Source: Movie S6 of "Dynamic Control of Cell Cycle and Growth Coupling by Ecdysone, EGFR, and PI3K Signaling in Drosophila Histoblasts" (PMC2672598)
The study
The authors combine clonal analysis with live imaging of Drosophila pupae to ask how growth and cell division are controlled in histoblasts, the precursors of the adult abdominal epidermis, which replace the larval epidermal cells during metamorphosis.

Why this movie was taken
It follows histoblasts lacking dp110 (the catalytic subunit of PI3K) in the posterior dorsal nest during the later period of histoblast proliferation. Homozygous dp110 mutant clones were induced at the blastoderm stage by MARCM and are labelled with GFP (green; the clone looks yellow in the frames, probably from overlap with red). Wild-type cells carry a nuclear histone marker, His2-YFP, shown in red. Coloured dots mark mutant cells and wild-type neighbours being compared; the colour code is not explained. Single-panel confocal time-lapse. The caption gives 18–27 h after puparium formation; the printed clock runs from 0 to 480 min in the usable frames, slightly shorter than that. Images in the study were taken every 5 or 10 min; which applies here is not stated. No scale bar.

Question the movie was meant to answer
Do dp110 mutant histoblasts divide during this period, and how does the timing of their divisions compare with that of wild-type neighbours?

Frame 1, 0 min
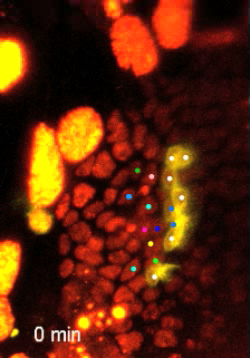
The posterior dorsal nest is in its later proliferative period, with small diploid histoblasts packed beside the larval epidermal cells they will replace. His2-YFP marks both: the larval nuclei are giant and very bright because these cells are polyploid and carry far more histone-bound DNA. Those in the close-up have mottled chromatin and largely smooth outlines, with no clear sign of dying yet. From other work, histoblasts grow without dividing in the larva, then divide rapidly at pupariation using stored mass, and later cycle more slowly as growth becomes coupled to division. Meanwhile the larval cells are extruded and die, making room for the nest.

PI3K, acting downstream of the insulin receptor, normally promotes growth by producing PIP3 and activating Akt and TOR. Cells lacking its catalytic subunit, dp110, therefore test whether these later divisions need that input. The GFP-labelled mutants form a narrow strip with a small separate patch, eight dotted cells in all, against nine dotted wild-type neighbours. That many mutant cells suggests their founders have probably already divided, though one founder cannot be assumed. Most histoblast nuclei look rounded and in interphase; a few compact, brighter ones could be mitotic, but one frame cannot settle that. GFP obscures the mutant nuclei, so their cycle phase is unreadable here.

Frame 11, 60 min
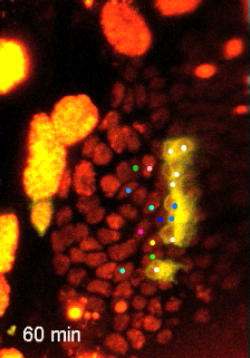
Wild-type histoblasts are still cycling in this nest. Near the larval cells, one undotted histoblast condenses its chromatin by 18 min and lines it up as a metaphase plate by 30 min. By 36 min the plate is gone, replaced by two smaller, bright nuclei on opposite sides of its former position that are probably its daughters. Mitosis therefore occupies only tens of minutes, so any lengthening of this later cycle must lie mainly in interphase, when cells rebuild mass.

None of the tracked cells has visibly divided: all eight mutant and nine wild-type dots remain single. One hour is too short to show that losing dp110 delays division, since the marked wild-type cells have not divided either. Rounded outlines now show within parts of the GFP strip, but chromatin state there remains uncertain.

The two giant larval nuclei beside the nest come to overlap, while their chromatin stays mottled without collapsing. Their cells are probably being displaced or rearranged as the nest grows, though tissue drift contributes too; I see no clear larval cell death here.

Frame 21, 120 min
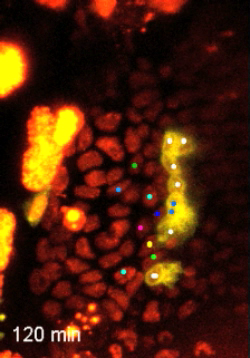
A marked wild-type histoblast beside the mutant strip is the first tracked cell to divide. Its pink dot sat on a rather bright nucleus at 60 min and has become two separated dots by 72 min; both are dropped by 90 min, probably because tracking of that cell was complete. None of the mutant cells has clearly divided. The mark in the isolated mutant patch looks doubled at 120 min, but GFP hides any chromatin separation. With eight wild-type dots also still single, one division is too little to show that losing dp110 slows the cycle.

Larval replacement is now visible too. The rounder giant nucleus beside the nest keeps its size until about 102 min, then shrinks and brightens sharply by 120 min, suggesting chromatin condensation in a dying cell. Farther out, smaller bright nuclei break up. A bright body that appears among the histoblasts by 120 min is probably nuclear debris, perhaps inside a hemocyte; in this tissue hemocytes are known to engulf extruded larval cells.

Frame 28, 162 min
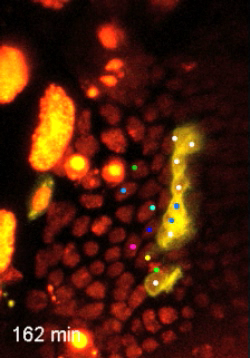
The larval cell that condensed its chromatin by 120 min is now dead and being cleared. Its nucleus splits by 126 min, and by 132 min it has left a large upper remnant and a separate round body. The remnant breaks into progressively smaller pieces by 162 min. Farther along the border a second larval nucleus breaks into lobes between 126 and 138 min, then dwindles to small remnants, and a faint diffuse histone signal spreads around the debris, probably released from the broken nuclei. The neighbouring giant nucleus remains mottled and intact, so death is taking some larval cells while sparing those next to them. Round bodies with a bright core and dimmer rim move about a histoblast's width or more within minutes, even reversing direction. This strengthens the hemocyte interpretation: they are probably phagocytes carrying histone-rich debris, although no hemocyte marker confirms it.

A second marked wild-type histoblast, near the isolated mutant patch, divides between 126 and 132 min; its paired dots are dropped by 150 min. The mutants still number eight, and the patch's doubled mark at 120 min is single again by 126 min, so it was not a division. Two of nine wild-type cells against none of eight mutants fits a slower cycle without PI3K, but the numbers remain too small to establish one.

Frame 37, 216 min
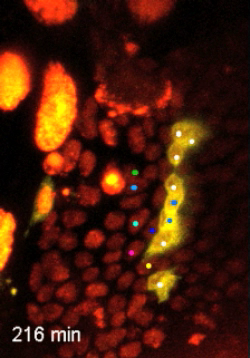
A third marked wild-type histoblast divides while every dp110 mutant stays undivided. This cell lies beside the isolated mutant patch; its chromatin is compact and bright at 162 min, consistent with metaphase, and by 168 min it has two separating daughters, whose dots are dropped by 186 min. The tally is three of nine wild-type cells against none of eight mutants. That supports a longer interphase without PI3K, probably because the mutants regain mass slowly, but six marked neighbours have not divided either. The mutant strip narrows to a thin neck between its third and fourth cells, suggesting shifting contacts rather than division.

Clearance of larval debris continues. Histone-rich pieces stream along the border and gather into an arc by 198 min, following the rim of a large, rounded body filled with faint, diffuse histone signal. That body is probably the shrinking remains of a dying larval cell whose nucleus has broken open; the arc could be debris inside hemocytes spread around it, or fragments pushed to its edge. One bright-cored body stays among the histoblasts throughout, so presumed phagocytes can linger as well as roam. The adjacent giant larval nucleus remains intact.

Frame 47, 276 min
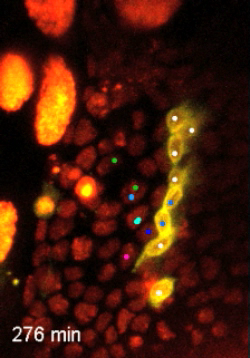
Wild-type histoblasts keep dividing while all eight dp110 mutants remain undivided. The marked cell between the strip and the isolated mutant patch brightens its chromatin by 234 min and is two by 240 min. Its daughters lie well apart by 246 min, one by each mutant group, and their dots are gone by 258 min. The green-marked cell has small, compact, bright chromatin at 270 min, consistent with mitosis, and two dots at 276 min, so it has probably divided too, although one dot lies close to the blue-marked nucleus. That makes four clear wild-type divisions, probably five, of nine, strengthening the case that cells without PI3K cycle more slowly. The mutants are not inert: the strip thins into a chain of elongated cells, probably reshaped as neighbours rearrange, and its visible nuclei look rounded, fitting interphase.

The debris arc breaks up after 228 min and only scattered pieces remain, so clearance is nearly complete there. A spindle-shaped, GFP-positive cell near the larval nuclei rounds up; it may be a labelled hemocyte. The adjacent giant larval nucleus stays intact.

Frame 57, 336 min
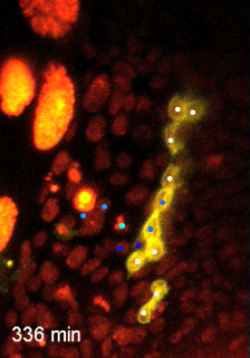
Histoblasts without PI3K can still divide, but most do so later than their wild-type neighbours. The isolated mutant cell rounds up by 282 min and is two cells by 294 min. The lowest strip cell rounds up around 318–324 min and has split into two rounded daughters by 330 min. This rapid passage from rounding to two cells, about 12 min, suggests that the mitotic machinery works without dp110, so the delay probably builds up in interphase, while the cells slowly regain mass.

Two of eight mutants have now divided, against eight of nine wild-type cells. The green-marked division is confirmed, and the pink-, dark-blue- and light-blue-marked cells divide by 318, 324 and 330 min respectively. The last wild-type cell, marked cyan, has compact, bright chromatin consistent with mitosis.

Ordinary histoblast nuclei now occupy the area of the former debris arc, consistent with the nest filling cleared space, though focus may contribute. The rounded GFP-positive cell moves in among the histoblasts by 306–318 min and back by 324–336 min, supporting its identity as a hemocyte. A second, fainter GFP-positive cell spreads branching processes among the histoblasts from 282 to about 318 min; its identity is unclear.

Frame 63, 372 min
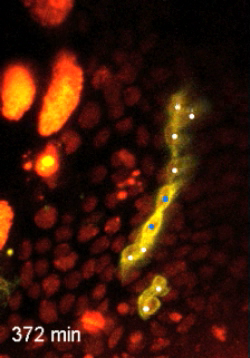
All nine tracked wild-type histoblasts have now divided, while six of the eight dp110 mutants have yet to do so. The cyan-marked cell, its chromatin compact at 336 min, has two well-separated condensed daughters by 342 min. Their nuclei enlarge and dim over the next 6–12 min as chromatin decondenses, and tracking ends by 360 min. No mutant divides here: the ten dotted cells are unchanged and the daughters of both earlier divisions stay in contact. The contrast supports an interphase lengthened by loss of PI3K, although we do not know how the wild-type cells were chosen.

Debris clearance looks increasingly like phagocyte traffic. A large, dim body with a cluster of histone-rich fragments appears beside the strip by 366 min and shifts several nuclear widths by 372 min, far faster than the epithelium; it is probably a hemocyte carrying engulfed nuclear material. The bright-cored body also leaves the histoblasts for the larval border, where the giant nuclei remain uncondensed.

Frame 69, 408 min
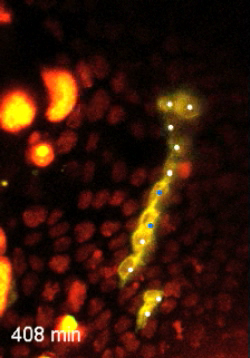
A third dp110 mutant histoblast has probably just divided, leaving five of the original eight undivided after all nine tracked wild-type cells had finished. The third cell down the strip looks rounder at 402 min, with one dot, and has two by 408 min, making eleven mutant dots. GFP hides its chromatin and is faint around the upper dot, so the split rests mainly on the tracking. Late, scattered divisions suggest that mutants reach the conditions for mitosis slowly and individually, rather than being arrested. The strip's upper end, where two mutants overlap, now holds a large rounded mass, so one of them is possibly entering mitosis.

Two adjacent larval cells that had stayed intact now seem to be starting to die. One giant nucleus narrows steadily from 372 min, then shortens by more than a quarter between 396 and 408 min into a smooth crescent, losing about 40% of its area overall. From about 396 min its neighbour rounds up and brightens, most sharply by 408 min, as its mottling disappears, consistent with chromatin condensation. Neither has fragmented. Meanwhile, the debris cluster drifts among the histoblasts until 402 min and is gone by 408 min, as expected for a migrating hemocyte's cargo.

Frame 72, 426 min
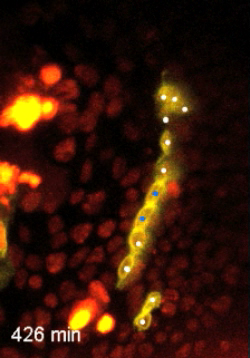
The dp110 mutants have reached their halfway point. One of the two overlapping cells at the top of the strip divides between 414 and 420 min, making twelve mutant dots and leaving four of the original eight undivided. The rounded mass there at 408 min therefore probably included a cell entering mitosis, although GFP hides the chromosomes and the marks do not show clearly which of the two it was. These later divisions again point to delayed rather than blocked cycling; without PI3K, slow growth probably postpones mitotic entry.

Larval death is now spreading along this border. The crescent nucleus becomes segmented by 414 min and breaks into separate masses by 420 min. Its condensed neighbour stays compact until then, then turns irregular by 426 min. A third giant nucleus, closer to the nest's middle, becomes ragged and fragmented over the last 6–12 min. A faint, diffuse histone signal with a rounded outer edge spreads around these nuclei, as expected if histone leaks into the dying cells' bodies. The bright-cored body beside them leaves its place, and a similar one now abuts the condensed nucleus, consistent with a hemocyte moving to a corpse, though new debris could look alike.

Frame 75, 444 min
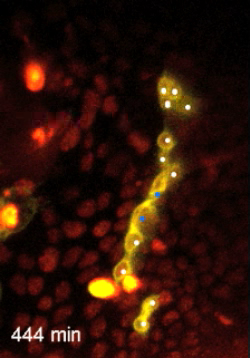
Five of the eight dp110 mutants have now divided, another delayed division rather than an arrest. The mutant just above the two blue-marked cells becomes two small, rounded, GFP-positive daughters by 432 min, one on each side of the strip, making thirteen dots; the displaced daughter rejoins the line by 438 min. GFP still hides the chromosomes, but here the cell shapes support the tracking. The three cells still undivided include both blue-marked ones, showing how variably cells without PI3K reach mitosis.

Larval nuclear remains are being removed quickly. The fragments of the nucleus near the nest's middle are almost gone by 438 min. The large condensed nucleus beside the former crescent becomes wedge-shaped at 432 min and a column at 438 min, leaving only small fragments and a separate round body by 444 min. That is too fast for digestion in place; probably it was pulled apart and carried off by hemocytes or left the focal plane. A bounded area of faint, diffuse histone signal persists there, probably the bodies of the dying larval cells. Two very bright bodies cross several histoblast widths to the strip's lower end, consistent with loaded phagocytes. At the larval border, a large GFP-outlined cell with shifting protrusions surrounds a bright histone mass. It may be a labelled hemocyte with engulfed chromatin, or a labelled dying larval cell.

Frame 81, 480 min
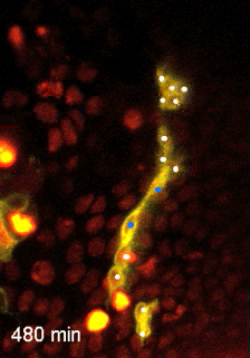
Six of the eight dp110 mutants have now divided, so loss of PI3K delays these divisions rather than abolishing them. The upper patch goes from four dots to five by 450 min, giving fourteen mutant dots; a brief extra mark at 462 min does not persist. The two blue-marked cells are still undivided at 480 min, which may be why they were marked. The nine wild-type divisions ran from about 72 to 342 min and the mutants' from 294 to beyond 480 min. Slow growth could explain this lag, but the movie measures neither cell mass nor full cycle length, and these are few cells.

The undivided cells are drawn apart: their marks separate to about one and a half times their 444-min distance, and the bridge between them thins, probably as neighbours rearrange. Meanwhile, a bright histone body circles the strip's lowest cell between 462 and 474 min, typical of a loaded hemocyte, and the GFP-outlined cell's chromatin mass moves toward the nest. Along the upper larval border the area of diffuse histone signal shrinks back from 450 min and small nuclei crowd in beside it, consistent with histoblasts filling space as the dead larval cells contract or are removed, although focus may contribute.

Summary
Diploid histoblasts multiply while the polyploid larval cells beside them die and are cleared, so proliferation is accompanied by tissue replacement. From other work, late histoblast divisions require growth, which PI3K promotes through Akt and TOR. All nine tracked wild-type histoblasts divided here, between about 72 and 342 min. The eight dp110 mutants stayed single until about 294 min; six had divided by 450 min, and two remained undivided at 480 min. Where visible, mitosis took only tens of minutes or less, so the lag probably builds up in interphase. Larval nuclei condensed and fragmented in two episodes: two separated nuclei at about 102–162 min, then three neighbours at about 396–444 min. Faint histone signal then filled rounded areas around the broken nuclei, probably the dying cells' bodies. Mobile, histone-rich bodies, probably in hemocytes, crossed the nest as debris disappeared, and small nuclei came to occupy some of the vacated area. Meanwhile the mutant strip thinned into a chain, probably as neighbours rearranged.

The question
Yes, dp110 mutant histoblasts divide, but later than their wild-type neighbours. The first mutant division (288–294 min) came when five of nine wild-type cells had already divided; by 342 min the tally was nine of nine against two of eight. Later mutant splits appear at 408, 420, 432 and 450 min. The median division time was roughly 276 min for wild-type cells and about 426 min for mutants. Shuffling genotypes among these cells rarely gives so strong a difference (about 1 in 700), though related cells are not independent. Division is answered clearly, with rounded daughters visible in several cases, although GFP hides mutant chromosomes and some splits rest on dots. Timing is answered partly: few cells, unknown selection of wild-type cells, and no full cycle, cell mass or earlier division recorded.

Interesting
The two mutants that remain undivided are adjacent and become strongly stretched by 480 min. They could be sisters sharing low mass, or tension could affect their cycle. I am sure of the pattern but not the cause; longer lineage tracking, volume measurement and laser cutting of junctions would test it.

Three neighbouring larval nuclei collapse within about 40 min after hours of stability, whereas earlier deaths spared adjacent nuclei. In other work, dorsal larval cells switch from isolated to clustered deaths as their endocytosis and EGFR/ERK signalling fall, with mass elimination from about 25 h after puparium formation (PMC11472926). The cluster here falls near 25 h if the clock starts at 18 h, but that study left out larval cells bordering the nests. Contact with histoblasts or shared timing could also explain it. Confidence in clustering is moderate; live caspase and ERK reporters, and blocking death in one larval cell, would distinguish these.

Bright histone bodies move through the nest, some lingering beside histoblasts and one circling a mutant cell. They are probably loaded hemocytes, which might also signal to histoblasts. Identity is fairly likely, signalling only a guess; a hemocyte marker and hemocyte ablation, with division timing measured, would test both.

